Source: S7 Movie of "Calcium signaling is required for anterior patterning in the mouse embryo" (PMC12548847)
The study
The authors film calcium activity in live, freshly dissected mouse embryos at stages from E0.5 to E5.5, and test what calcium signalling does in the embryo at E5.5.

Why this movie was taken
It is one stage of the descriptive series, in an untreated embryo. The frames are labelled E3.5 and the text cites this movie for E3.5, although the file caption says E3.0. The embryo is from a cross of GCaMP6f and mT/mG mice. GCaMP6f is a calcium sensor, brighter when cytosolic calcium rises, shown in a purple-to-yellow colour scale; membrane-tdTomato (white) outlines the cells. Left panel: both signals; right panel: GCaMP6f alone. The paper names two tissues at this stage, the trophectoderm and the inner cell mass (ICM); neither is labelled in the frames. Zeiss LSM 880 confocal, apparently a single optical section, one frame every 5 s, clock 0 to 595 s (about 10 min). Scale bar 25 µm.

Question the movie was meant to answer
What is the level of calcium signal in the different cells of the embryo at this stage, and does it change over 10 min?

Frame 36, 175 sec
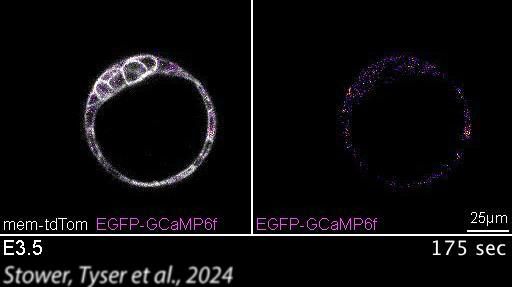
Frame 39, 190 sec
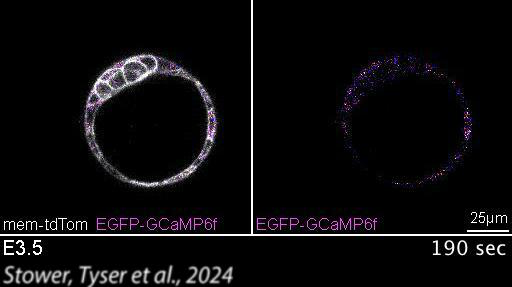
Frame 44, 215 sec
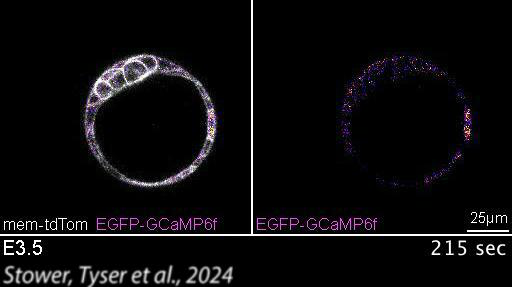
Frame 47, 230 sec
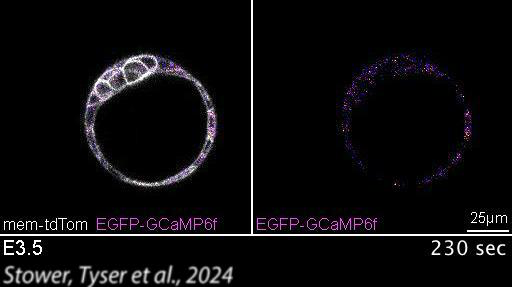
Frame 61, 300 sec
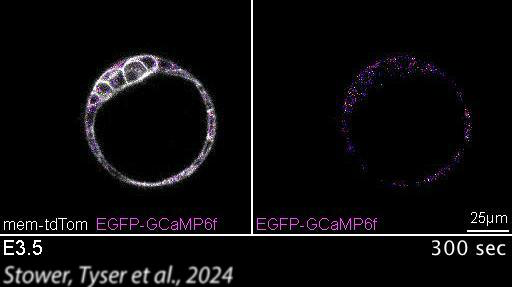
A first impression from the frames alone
A single mural cell makes a brief, cell-wide calcium transient in an otherwise quiet blastocyst. Seen: GCaMP6f fills the cell from end to end at 215 and 220 s, at about 1.75 to 1.8 times its usual level by my earlier comparison. It falls at 225 s and is back by 230 s. No earlier swing of this cell was as large or lasted more than one frame, and membrane-tdTomato shows no shift of the wall. Established: GCaMP6f brightens when calcium rises, and transients in non-excitable cells often last seconds to tens of seconds. Inference: this is a real release or entry event that the cell then clears. A spontaneous transient in one untreated mural cell would mean the stage is not fully silent, and an embryo-wide average would hide it.

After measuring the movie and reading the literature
One mouse blastocyst cell flashes calcium, perhaps twice
One cell in the outer wall of one untreated mouse blastocyst shows a real calcium flash of about 15 seconds, which the authors already report; a second rise four minutes later and a passage into one neighbour are only suggested.

The outer wall of this E3.5 blastocyst contains one mural trophectoderm cell, bounded by a bright cross-wall at each end. At 215 and 220 s the whole cell, both poles and the dimmer centre, brightens to 1.73 and 1.85 times its median; it falls to 1.40 at 225 s and is back by 230 s. The rest of the ring stays at 1.03-1.04. Sectors away from the cell and its neighbour never match it (pair z at most 4.2 against 6-7), and a simulation with the cell's own noise gives p 0.0012 on conservative assumptions. The membrane marker, once the calcium signal is subtracted from the merged panel, does not rise (0.96-1.00), and the wall does not move. The first reader's observation is right, and a real calcium transient is by far the best explanation. This is one event in one cell of one embryo.

It is not new. The paper says that a single transient was seen in a trophectoderm cell in one of its six E3.5 embryos, citing this movie, and calls pre-implantation transients rare. Fig 1D' seems to point at the same cell, in a maximum projection, as an example of high trophectoderm calcium. If so, that example is partly set by brief rises; this is inferred from matching a rotated image.

Two details go beyond the text, and both are weak. First, the cell brightens again at 465-470 s (1.70, 1.60) and 490 s (1.60). If real, the paper's own terms would make this an oscillation. But p is 0.10 when this cluster is counted as baseline, the membrane signal reads 0.94 in those frames, and the cell is noisier than its surroundings throughout. Second, the arc just beyond the lower cross-wall peaks at 225 s, one frame after the cell (1.90 times, z 6.4), and the merged panel agrees (z 5.0); the upper neighbour does not respond. This follows only 1 of 5 rises of the cell. Much of it lies close to an oblique wall, so an overlapping edge of the same cell is a fair alternative.

No second E3.5 movie is supplied. In the same scan E1.5 and E2.5 give no tile above z 5, E3.0 gives 1 of 152, and E5.5 gives 82%, so the method finds transients where they are plain.

Whether the cell acts spontaneously or answers to dissection or light, and where the calcium comes from, is untested. Raw per-cell traces from the six E3.5 embryos, and fast z-stacks that include the neighbours, would settle repetition and spread.

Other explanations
Shot noise: about 3%. Against: p 0.0012 even under the conservative null; pair z 6-7 against at most 4.2 in sectors away from the cell and its neighbour.
Focus or movement: about 4%. Against: tdTomato 0.96-1.00 and a stable wall at f44-46. For: a small axial shift could change cytoplasm more than membrane, and for the later cluster tdTomato reads 0.94, so focus, or exclusion of clipped pixels, is a live rival there.
Display or compression artefact: below 3%. Against: three brightness readouts agree. For: no tested colour map fitted well, so ratios are not true dF/F; the merge magenta does not rise in the cell at f44-45 (1.05, 1.15), as expected if the colour turns yellow, while merge green rises (1.19, 1.16).
Dissection, damage or light as the trigger: not excluded; this would be a cause of a real transient.
For the neighbour's rise: cell-to-cell spread; a thin overlapping edge of the same cell under the oblique wall; or chance on a dim baseline. Part of the rise lies close to the wall (2.9x at 19-30 degrees), which favours overlap; the 33-43 degree part also has its maximum of the movie at f46, but only 1.69x, z 3.5.

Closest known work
PMC12548847 (source, opened): the same transient in the same movie. What is left: the possible second rise at 465-490 s and the possible passage into one neighbour at 225 s; neither is in the passages read.
PMC9249788 (opened): Fluo-4 calcium microdomains up to blastocyst; direct dye staining gave no valid data in post-compaction trophectoderm and ICM; the passages read describe no cell-wide transients.
PMC12043133 (opened for calcium terms): Na+ dynamics in mouse trophectoderm, a different ion.
PMC10105462 (abstract only): blastocyst proteases cause calcium oscillations in endometrial cells, not in the embryo.
Eight searches returned no paper on spontaneous calcium transients or waves in blastocyst trophectoderm; they cover titles and abstracts of open PMC papers only.

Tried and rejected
Repeated frames: none. Whole-field change: rest of ring 1.03-1.04. tdTomato rise: the merge green rose with GCaMP because the merge contains GCaMP; subtracting the panel removed it. Colour-map inversion: poor fit, so brightness was used. First tile scan of other movies failed on labels and on E5.5; redone with a mean threshold and E5.5 as a working positive control. Repeated spread to the neighbour: not found after the other 4 rises. Slow rise at 47-80 degrees, f63-72: z below 3, not pursued.

